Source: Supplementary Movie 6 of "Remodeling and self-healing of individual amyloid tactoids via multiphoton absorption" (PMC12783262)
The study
No living cells are filmed. Short amyloid fibrils made from β-lactoglobulin, a milk protein, are kept in water at pH 2 in a sealed glass capillary, where they separate into liquid crystalline droplets (tactoids) within an isotropic solution. The authors focus a femtosecond infrared laser (about 810 nm, 100 fs pulses) on chosen regions of single droplets to heat them locally by multiphoton absorption, and film the response.

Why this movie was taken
It is one of several cutting tests with different patterns. A cholesteric tactoid (fibril direction twists periodically along one axis) was cut by the laser into four parts. The droplets are hybrids containing fluorescent latex nanobeads about 30 nm wide (green), which are enriched in the tactoid and appear as bright and dark bands that follow its cholesteric order. Single-panel confocal fluorescence view; printed clock from 0 to about 8 min 24 s; scale bar 25 µm.

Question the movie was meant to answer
What happens to the shape, position and banding of the pieces after cutting, and on what timescale?

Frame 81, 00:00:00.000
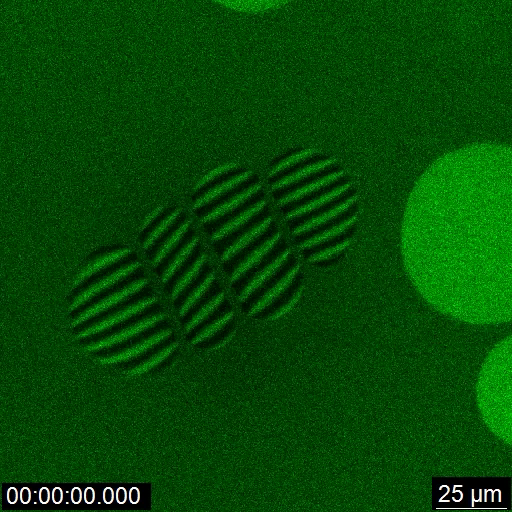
These droplets are protein condensates with liquid-crystal order. At pH 2, short, stiff β-lactoglobulin fibrils are strongly positively charged. Above a threshold concentration they gain more packing freedom by aligning than they lose in orientational entropy, so dense ordered droplets separate from dilute isotropic solution. In a cholesteric tactoid the fibril direction rotates steadily along one axis, and droplet shape balances interfacial tension, fibril anchoring at the surface and elastic resistance to bending and twisting. The nanobeads report that order: bright bands hold more of them, and dark bands, dimmer even than the solution, probably exclude them. Bands normally repeat every half pitch, here about 6 µm.

The experiment asks whether pieces stay separate, relax or fuse, and whether the twist survives.

The clock starts after cutting: four pieces already lie in a row, separated by unbanded gaps about 3 µm wide, consistent with fibril order being lost along the heated lines. The gaps are somewhat dimmer than the open solution, perhaps because beads there were bleached or the dark droplet surfaces blur into them. The cuts run roughly along the helical axis, across the bands, so each piece keeps a full stack of layers. Their ends are already rounded, leaving notches between neighbours, and bands in the second piece tilt more steeply, suggesting early reorientation. Nearby unbanded droplets are uncut references, though their internal order is unclear. They are about twice as bright as the cut one, which has probably been partly bleached.

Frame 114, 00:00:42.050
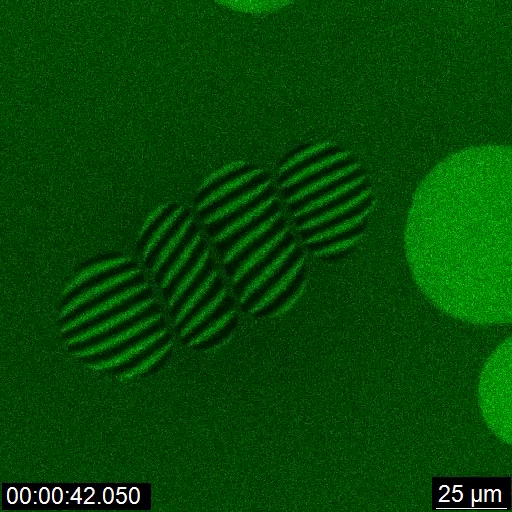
The four pieces are relaxing as separate droplets, and the row is spreading outward as they do. Each cut face added surface without adding volume, so interfacial tension now pulls the flat sides into curves. Every piece thickens along the row by about 2 to 4 µm, the thin second one included, and their flanks bulge while the notches between neighbours deepen. The two end pieces move apart gradually, lengthening the row by roughly 10 µm in 42 s. Their opposite movement rules out simple drift, and the gaps do not widen, so the lengthening comes from the pieces themselves: as each one rounds, it pushes its neighbours along through the thin isotropic film.

The middle pieces shorten only slightly across the row, and the imaged section of the four together grows by about 8%. Fibril fluid is therefore probably flowing in from other depths, as expected if flat slices round up, although fibrils may also be reordering from the heated gaps; one optical section cannot tell.

The gaps persist, with no fusion. The bands stay sharp, similarly spaced and still mismatched in tilt between neighbours, so the cholesteric twist survives while shape changes. Such slow relaxation fits very low interfacial tension acting on a viscous fibril fluid.

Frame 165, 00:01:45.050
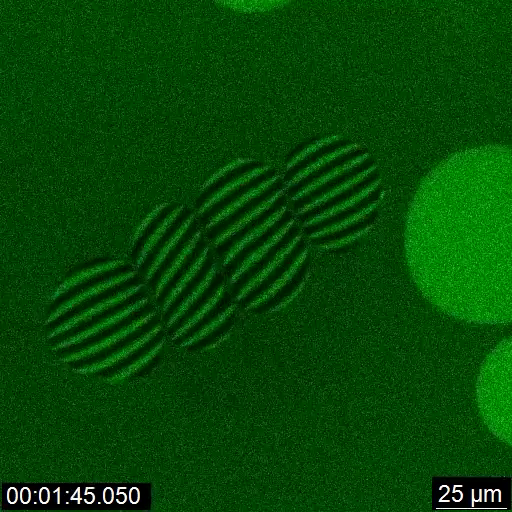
The pieces are still rounding under interfacial tension, but more slowly. The row gains another 8 to 9 µm in 63 s as both end pieces keep moving outward, compared with about 10 µm in the previous 42 s. This slowing is expected as the surfaces approach shapes with less excess area and the driving force falls. All four pieces keep thickening along the row while the two middle ones shorten slightly across it, and the notches between them deepen. Their thickening accounts for the spreading, so the pieces are probably still pushing one another apart.

The gaps have thinned to narrow seams, yet no band clearly runs from one piece into the next. Probably the isotropic film between them drains slowly, and mismatched fibril directions may make merging costly, though seams this thin could hide local contact. Band spacing is nearly unchanged and the second piece keeps its steeper tilt, about 20° from the row axis against 10° or less elsewhere, so the layers are carried along by flow rather than rebuilt. Bright bands dim by about 4%, as the uncut droplets do, which fits bleaching. Dark bands brighten slightly, so the contrast softens without the droplet losing beads overall.

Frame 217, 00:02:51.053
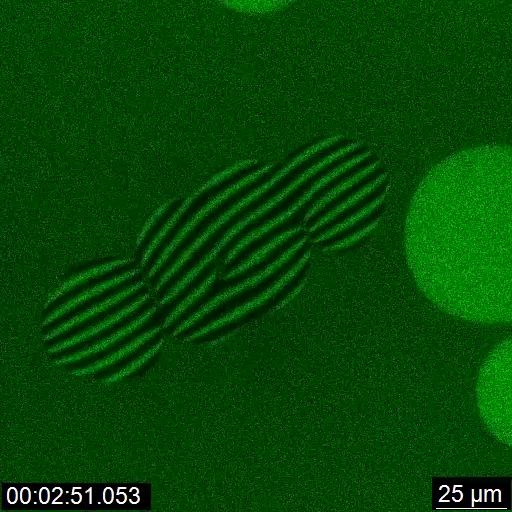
The droplets have begun to coalesce, and their cholesteric layers reconnect as they do. Between about 2:06 and 2:18 the seam between the two middle pieces opens near its flanks. Bright bands then run from one piece into the other, and an isotropic pocket trapped midway shrinks to a small dim spot. By 2:51 the third piece has also joined the outer piece beside it along one flank, while their other flank keeps its notch and seam. The opposite end piece still looks separate.

Fusion follows a long wait, probably because the isotropic film had to drain; once contact forms, bridging takes seconds to tens of seconds. The tilt mismatch did not prevent merging: the bands bend smoothly across the joins. Where layers do not pair up, bands end at the residual spot, which resembles a dislocation, so elastic distortion probably remains there. Meanwhile tension is filling the notches between the middle pieces, and the row lengthens by only about 4 µm.

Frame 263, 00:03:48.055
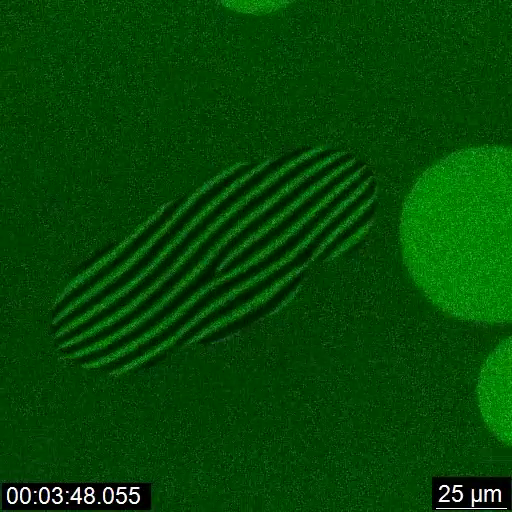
The last separate piece has now fused, so all four are again one cholesteric droplet, and interfacial tension is pulling it into a single compact body. By about 3:00 bands cross the seam between the end piece and its neighbour. The dim spots left along that join fade by 3:30, probably as trapped isotropic solution escapes and fibrils realign. The droplet now shortens by roughly 8 µm, reversing the earlier spreading, because a continuous body lowers its surface area by filling its necks. Most notches smooth out; only the one beside the opposite end piece persists, as a shallow cleft.

The layers straighten too: kinks at the joins relax into gentle S-bends at similar spacing, lowering bend energy without rebuilding the twist. In the middle, one bright band still ends between two continuous neighbours, now without an obvious isotropic pocket. This supports a dislocation, probably one extra half-pitch layer. Such a defect cannot simply smooth away; it must reach the surface or meet an opposite defect.

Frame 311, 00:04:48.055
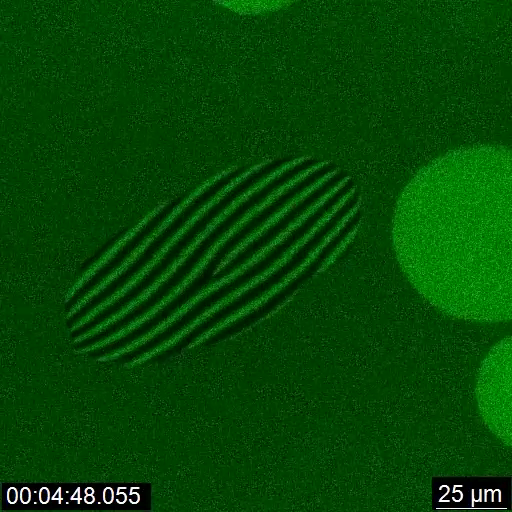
Interfacial tension is now rounding the fused droplet as one body. Both ends retract toward the centre at similar, fairly steady rates, shortening it by about 12 µm in 60 s, so the ends are being drawn in, not drifting. The nearest uncut droplet follows: its facing edge moves in by about 3 µm while more distant droplets stay put, so the retreating end probably draws isotropic solution after it. The last cleft is still visible at 4:18 and only a trace at 4:33, and by now the outline is a nearly smooth, elongated oval without the necks that marked the old cuts.

The cholesteric layers follow this flow. Their spacing hardly changes as the layers shorten along the droplet, but they are tilting away from its long axis, from about 9° to 13°, as expected for layers set obliquely in a body that is being shortened. The width stays constant while the imaged section shrinks by about 8%, so material probably slides along layers and out of the imaged plane; changing the spacing would alter the twist and cost elastic energy.

The central band still ends between two continuous neighbours, in almost the same place, while layers beside it keep an S-bend. The outline thus heals faster than the internal order: the probable dislocation stays trapped, as moving it would require layers to break and reconnect.

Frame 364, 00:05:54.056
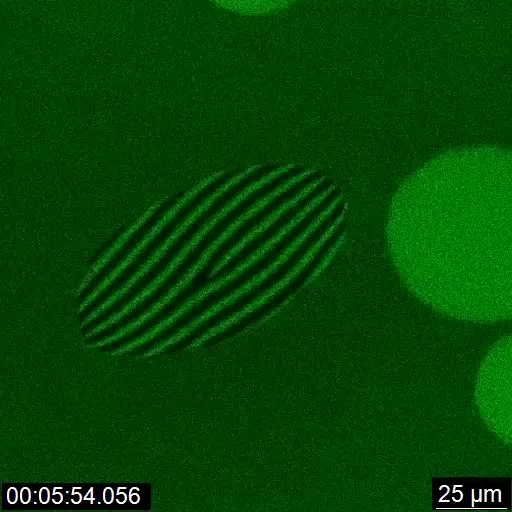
Interfacial tension is still drawing the droplet into a rounder shape, but the pull is weakening as excess surface is used up. The tactoid shortens by about 10 µm in 66 s, slower than the 12 µm in the previous minute, and both ends retract by similar amounts without pausing.

Its width grows by only about 1 µm, so the imaged section loses another 9% of its area. This favours flow out of the imaged plane: fibril fluid is probably making the droplet rounder in depth. That would reverse the early spreading, when the section grew. A small vertical drift or slight dissolution could look similar.

The cholesteric layers keep their spacing of about 6 µm and shorten at their ends, so the twist is preserved while the outline changes. They tilt further from the long axis, to about 15°, so the layer stack is being sheared as the droplet shortens.

The S-bends beside the central defect have not relaxed; the two layers passing its tip are if anything slightly farther apart. The extra bright band still ends at nearly the same place within the droplet, so the probable dislocation remains trapped: the surface flow reshapes the layers around it without moving it out.

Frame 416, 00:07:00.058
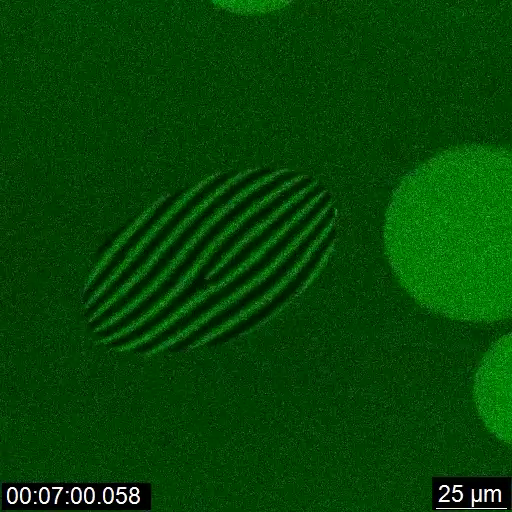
The droplet is still rounding under interfacial tension, but progressively more slowly. It shortens by about 7 µm in 66 s, from roughly 105 to 98 µm, compared with 10 µm over the previous interval of the same length. Both ends retract by similar amounts. This gradual decay, without jumps, is what other amyloid tactoids show: after stretching, their length relaxes as a single exponential toward a nearly, not perfectly, spherical shape (PMC9120485). The section is still about 1.65 times as long as wide, so the droplet has not finished relaxing. It may not become a sphere, because fibril anchoring and layer elasticity could balance the tension first.

Width changes by only 1 to 2 µm, so the fibril fluid is still probably redistributing in depth. Bands keep their spacing of about 6 µm while shortening at their ends, so the pitch is preserved.

The probable dislocation has not healed: its band still ends near the droplet's centre, flanked by the same S-bends. The remaining surface force apparently cannot drive the layer rupture needed to remove it.

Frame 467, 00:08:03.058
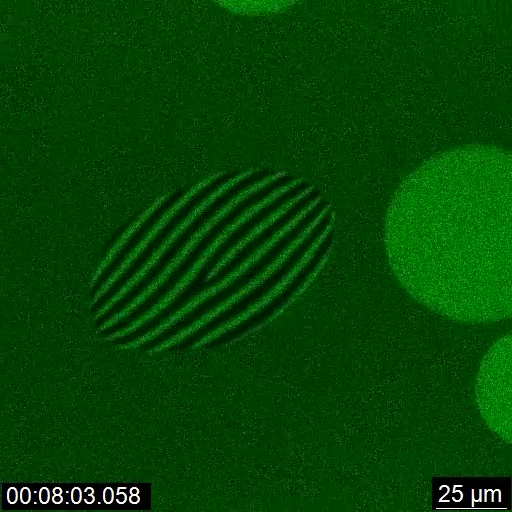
The fused tactoid keeps rounding, as interfacial tension has less and less excess surface to remove. It shortens by only about 4 µm in 63 s, from roughly 98 to 94 µm, against 7 µm over the previous similar interval. Both ends still retract by about 2 µm each, and width barely changes.

The retraction slows in step with the length still to be lost, as in a single exponential decay with a time constant of about 3 minutes. If that continues, the droplet would settle near 82 µm by 60 µm, so roughly a tenth of its length remains to be lost and it would stop while still about 1.4 times longer than wide. Such a shape would be natural for this phase: an uncut hybrid tactoid reconstructed in three dimensions in a companion movie is flattened along its helical axis to a similar degree. This strengthens the guess that fibril anchoring and layer elasticity oppose further rounding, though flow out of the imaged plane leaves its full shape unknown.

The cholesteric bands stay sharp at about 6 µm spacing, so the twist has survived. They now lie about 18° off the long axis. The central band still ends in almost the same place, beside the same S-bends. The droplet has therefore healed its outline within minutes, yet the probable dislocation persists as an internal trace of the cutting and imperfect rejoining.

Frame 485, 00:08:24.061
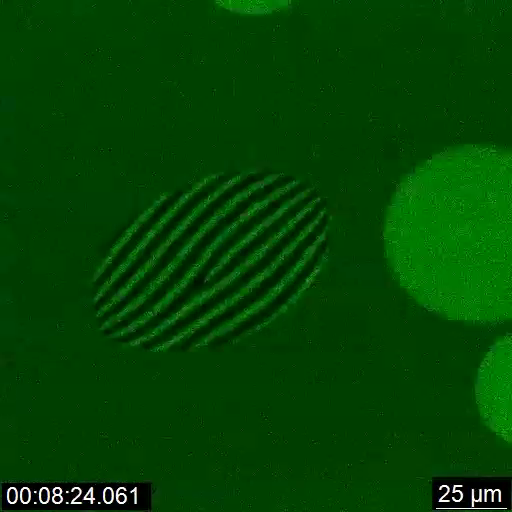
The fused tactoid is still relaxing, though too slowly for much change to show in so short an interval. It shortens by about 1 to 2 µm in 21 s, near the limit of what can be measured because compression softens the last frames. This is what the decay of the previous minutes predicts with several micrometres still to go, so the droplet has not reached mechanical balance, and its elongated resting shape remains an extrapolation.

The cholesteric layers keep their spacing of about 6 µm and their gentle S-bends, and the central band still ends between two continuous neighbours. The probable dislocation has therefore outlasted both the rejoining and most of the rounding.

Overall, the cut pieces round and spread for about two minutes, fuse by about three, and then relax as one droplet for more than five. The twist survives throughout, probably because each piece kept its layer stack, so neighbours only had to pair up layers, and the one probable mismatch stayed trapped.

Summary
Amyloid fibrils align into dense cholesteric droplets because packing together costs them less entropy than staying disordered. The droplet's shape then balances interfacial tension against fibril anchoring and layer elasticity. The nanobeads report the layers as bands. At 0:00 four cut pieces already lie in a row, separated by unbanded gaps that are slightly dimmer than the isotropic solution. Each piece keeps its own stack of layers.

Until about 2 min the pieces round up, and the row lengthens by nearly 20 µm while the gaps thin to seams. From about 2:06 the middle pieces merge, the third joins one end piece at about 2:30, and the other end piece follows at 2:55 to 3:00. The single droplet then fills its necks by about 4:45 and shortens ever more slowly, from about 115 µm at 4:48 to just over 90 µm at 8:24. Band spacing stays near 6 µm, but one band still ends inside the droplet, probably at a dislocation.

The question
The movie answers this clearly for the rejoining in this droplet, and partly for the final state. The pieces round and spread for about 2 min (0:00 to 1:45), then fuse within about another minute (2:51, with the last join at about 3:00). They do not remain four droplets. The merged outline is smooth by 4:48 and relaxes to a shorter oval by 8:24, still about 1.5 times as long as wide. The end point is not reached: an exponential with a time constant of about 3 min describes the shortening and points to roughly 82 µm. The banding survives in every frame: tilts differ between pieces at 0:00 and 1:45, then bands join across the seams, leaving one unmatched. The uncut tactoid and the cutting itself are not shown, and one optical section leaves the depth unknown. The paper's companion movies of droplets cut across the layers into two and three pieces also spread, fuse and round over minutes, so the sequence is not peculiar to this droplet, but three examples do not give general times.

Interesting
First, the pieces spread before they fuse. All four thicken along the row, and this adds up to the whole lengthening, so rounding pieces probably push each other apart through the isotropic film; residual flow from heating or repulsion between charged fibrils could contribute. I am fairly confident in pushing, because the gaps do not widen. Cuts of varied width, piece shape and salt concentration would separate these explanations.

Second, one extra half-pitch layer probably stays trapped near the old middle join for more than five minutes. The cut may have written a lasting defect into the droplet. The companion droplets cut into two and three pieces end with continuous bands in the imaged section, so such a defect is not inevitable; the strong tilt mismatch of the second piece may have caused it here. I am fairly sure a band ends there, less sure why. Three-dimensional polarised imaging before and after cutting, with controlled tilts between pieces, would test this.

Third, the imaged section grows by about 15% while the pieces spread, then shrinks by about a quarter as the fused droplet shortens at nearly constant width. Meanwhile its layers turn from about 7° to 18° off its long axis. Fluid may move into and then out of the imaged plane, shearing the layer stack, or some fibrils may dissolve late. I favour flow, with moderate confidence, because the section first grows and the three-piece companion behaves alike. Repeated z-stacks measuring volume, with uncut controls, would decide.

